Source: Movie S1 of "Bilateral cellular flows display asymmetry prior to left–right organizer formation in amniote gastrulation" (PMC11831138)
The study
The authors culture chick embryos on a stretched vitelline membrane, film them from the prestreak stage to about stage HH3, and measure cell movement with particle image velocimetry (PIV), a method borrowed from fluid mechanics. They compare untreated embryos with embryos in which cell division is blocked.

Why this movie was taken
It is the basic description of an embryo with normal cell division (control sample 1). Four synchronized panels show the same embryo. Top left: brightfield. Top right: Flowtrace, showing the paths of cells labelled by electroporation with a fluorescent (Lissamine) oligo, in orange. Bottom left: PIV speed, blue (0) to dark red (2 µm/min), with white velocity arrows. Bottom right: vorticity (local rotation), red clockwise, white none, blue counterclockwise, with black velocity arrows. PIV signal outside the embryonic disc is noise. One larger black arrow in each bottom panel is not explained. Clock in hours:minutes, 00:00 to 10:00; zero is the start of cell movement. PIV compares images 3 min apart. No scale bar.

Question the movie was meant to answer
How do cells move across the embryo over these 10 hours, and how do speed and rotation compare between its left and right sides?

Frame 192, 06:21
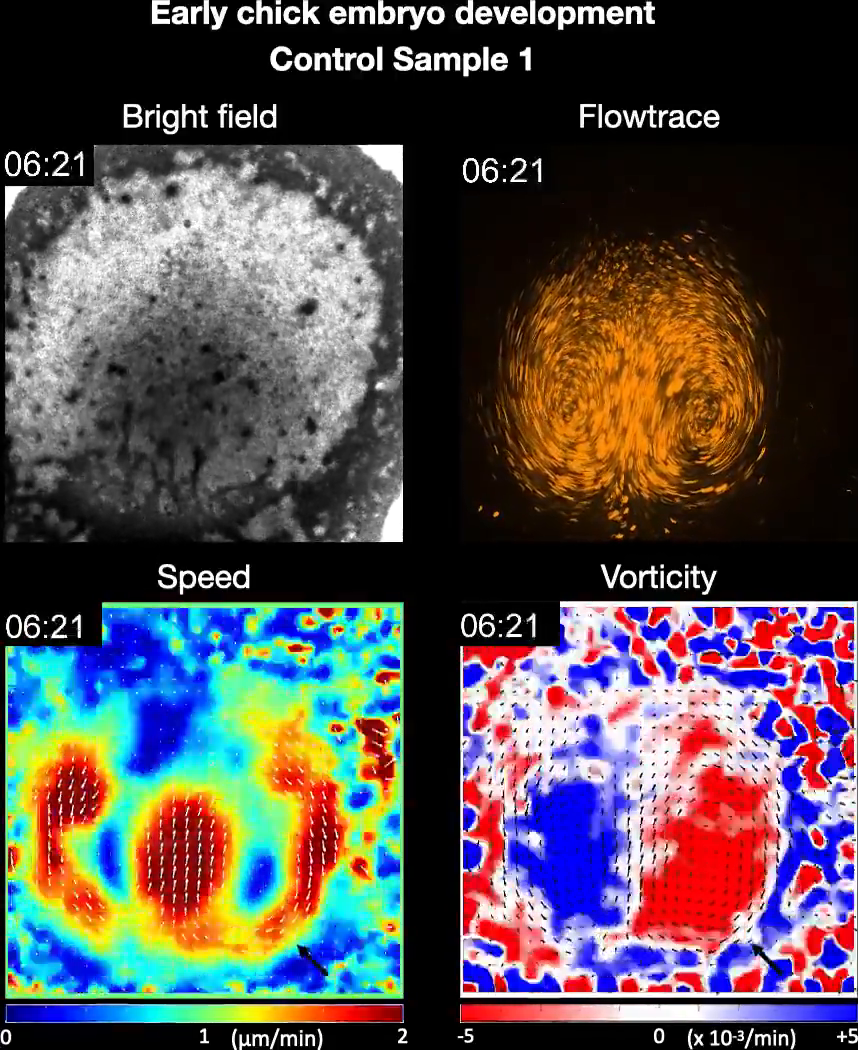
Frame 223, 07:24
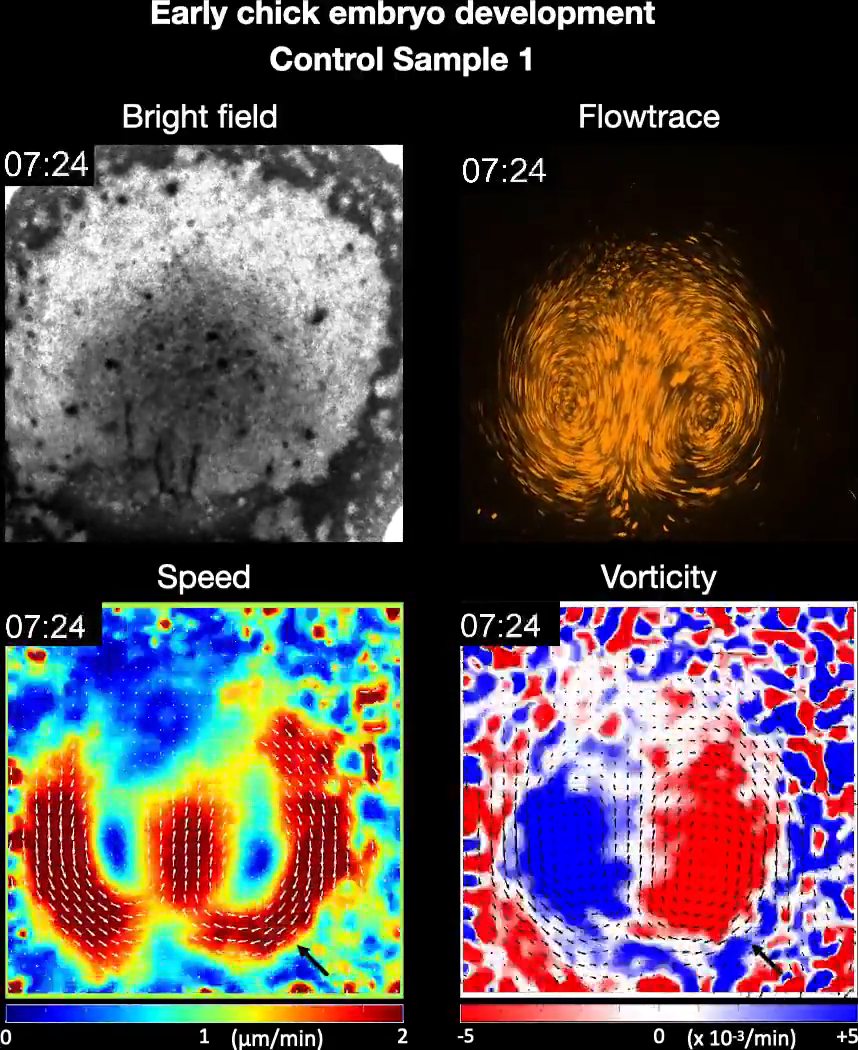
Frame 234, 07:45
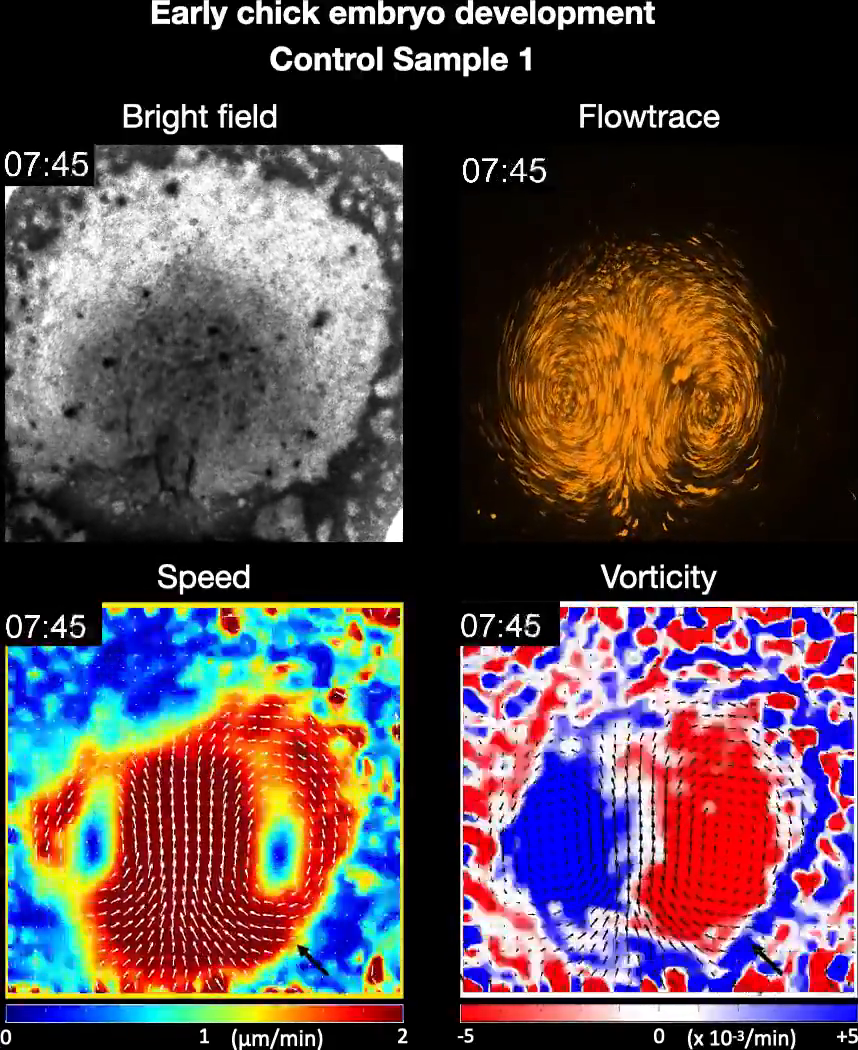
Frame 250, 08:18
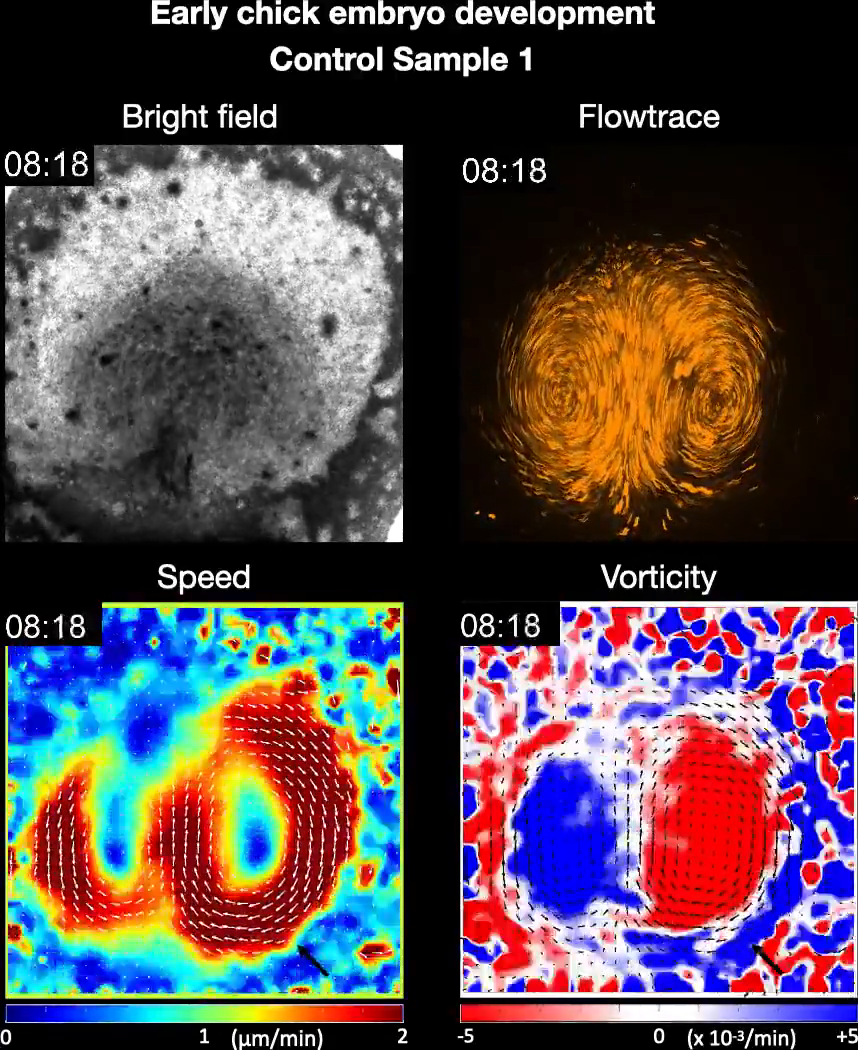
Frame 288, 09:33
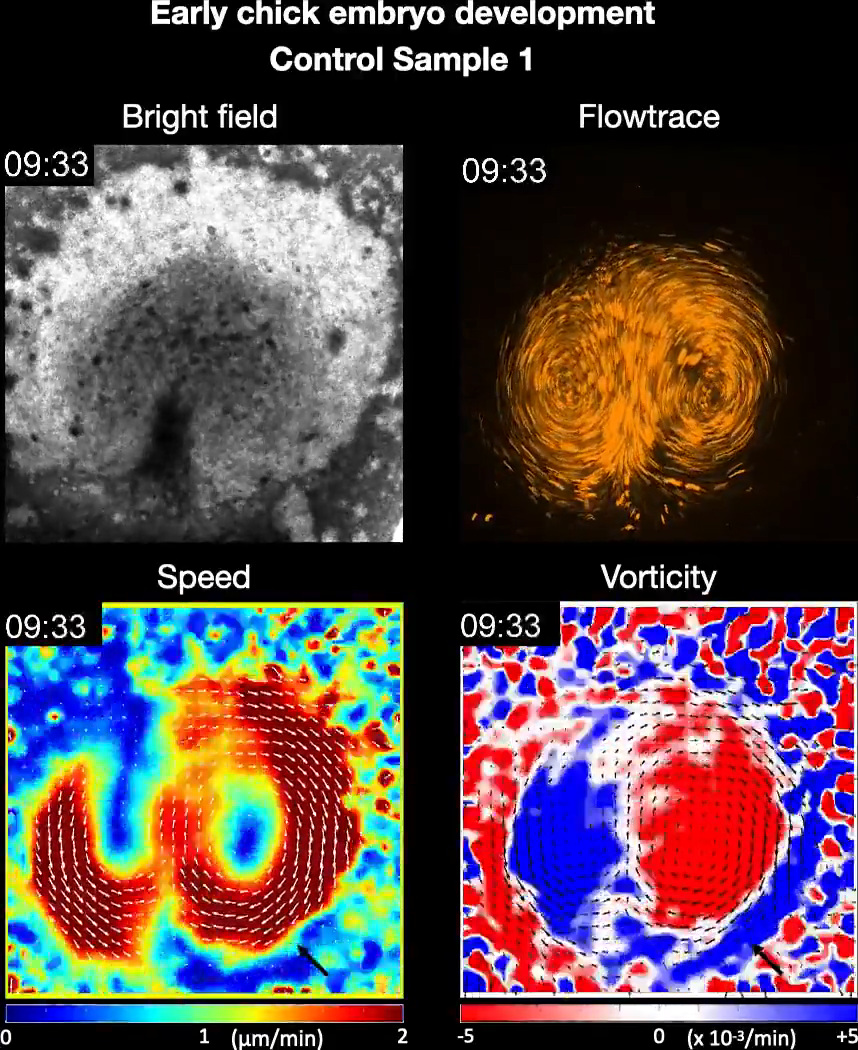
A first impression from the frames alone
A transient forward surge slides the inner sheet within a nearly still frame. Seen: between 07:24 and 07:42 a three-stream pattern becomes one broad forward stream beyond the speed limit of the scale, with displaced slow cores and weaker flanks. By 08:00 the three streams return. The anterior tissue stays slow, and my earlier comparison found little motion of the surrounding area opaca. Inference: cell rearrangement programmes seem unlikely to switch off and on this quickly. A contraction pulse, release and re-attachment of the posterior rim, or fluid beneath the disc pushing the sheet could do it. Such an event would show that the epiblast is mechanically only loosely tied to its surroundings.

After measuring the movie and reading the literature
One chick embryo's rear half briefly shifts forward
In one cultured chick embryo, once in ten hours, the rear half stopped stretching backward and shifted forward for about 20 minutes, roughly 10 micrometres overall and 20 in the midline; the cause is untested, but a brief loss of grip at the rear edge would fit.

Cause untested, stated first: the posterior rim is out of frame, there are no membrane marks, no myosin image and no second control movie. What follows rests on one event in one of one control movies; the single other movie (aphidicolin) has none.

In this chick embryo cells run backward along both flanks and forward along the midline, while the disc is stretched outward. At about 07:30 that changes for roughly 20 minutes. The authors' fluorescence PIV saturates over the posterior half from frame 228. My optical flow on the brightfield panel shows the midstream doubling, from about 0.20 to 0.41 px/min (about 1.6 to 3.3 um/min), within three intervals and easing after 07:48. There is no brightness or sharpness step and anterior tissue does not shift, so this is not a stage or focus jump.

The pattern is largely the old vortices plus a forward motion, positive in five of five strips but two to three times stronger in midstream than on the flanks. Faster midline, slower flanks and displaced slow cores then follow; cell rearrangement need not switch off and on. The fit improvement (75% to 91%) used extra terms and was not tested on held-out data.

'Nearly still frame' is wrong. Posterior and right area opaca, which had been moving backward, stop or reverse, although the bottom-left patch has poor texture. Head-tail stretch becomes shortening of similar size. Recovery is uneven: the right core returns by 07:54, the left core after 08:00, and stretching only near 09:00. Anterior spreading was already slowing beforehand.

A brief slip of the posterior rim is my leading explanation at 40%. A posterior contraction pulse (27%) and a culture effect such as membrane slackening (25%) are not excluded. Against rim slip: the velocity is a plateau, the visible edge in S1 shows no retraction, and published re-attachment is slower (PMC9490332). Movie S2 is mixed: its posterior edge retracts at two angles and advances at two neighbouring ones. The claim of a loosely tied epiblast does not follow.

I found no mention in the text read. Hourly averages fold the event into the 7-8 h panel of Fig. 2, the window in which right dominance is dated for this embryo; no causal link is shown. Several figures including this embryo (3C, 6, S4, S6-S9) remain unopened because calls ran out. The nearest paper opened, PMC12137940, establishes rim pull and contraction on cutting. What remains is one unprovoked, timed instance: modest, and chiefly a caution when comparing speeds over short windows.

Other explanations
(a) Active posterior contraction pulse: 0.27. For: midstream excess is largest; the streak darkens from about 07:45-08:21; tissue behind a contracting zone would also be pulled forward. Against: onset within one or two intervals; the surround moves with it. Not excluded.
(b) Culture effect, such as membrane slackening on the ring, fluid shift, slight tilt or buckling: 0.25. For: no fixed marks on the membrane, one embryo only, broad field, small rotation change. Against: no focus, brightness or whole-frame step. Not excluded.
(c) Registration, stage or frame-interval artefact: 0.03. Anterior tissue does not shift, flanks slow, two channels agree.
(d) PIV or colour-scale artefact: 0.02. Reproduced by unsaturated brightfield flow.
(e) Cell rearrangement switching off and on: 0.03. Old vortices persist with gain ~1, though that fit is descriptive.

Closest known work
NEAREST OPENED: PMC12137940 (passages), Control of tissue flows and embryo geometry in avian gastrulation. Same: rim crawling pulls the embryo, myosin contraction opposes it, severing the boundary causes contraction, edge-cell ablation stops spreading only transiently. Left as new: one unprovoked 20 min forward shift in one untreated culture, timed to 3 min; the mechanics are not new.
PMC9490332 (passages): edge attachment generates and maintains tension; adhesion inhibitors cause transient detachment and a short arrest. Differs: induced, and tissue flow not measured in the passages read.
PMC10241863 (passages): slack vitelline membrane impairs early expansion. Differs: hours-long manipulation.
Not opened: PMC11087055 (same group's polonaise paper) and PMC13547755 (blastoderm adhesion), seen only as search openings. Kucera and Burnand 1987 on mechanical tension and movement in the chick blastoderm is known to me only as a reference in a check and may already describe such events.

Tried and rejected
Whole-frame shift (anterior tissue unmoved). Focus or exposure jump (no step). Missed frame or longer interval (flanks slow; about six PIV images). Pure speed-up of the existing flow (75% of variance against 91% with a smooth offset, not held out). Sliding of an inner sheet in a still surround. Flowtrace for timing: traces show no clear step. Blastoderm edge in S1: only right corners visible; lower-right edge slows slightly about 07:45-07:57, upper-right edge does not, so no support from the edge itself. S2 brightfield spikes lasting about one interval are absent from its PIV, so treated as timing artefacts. No call was left for further tests.

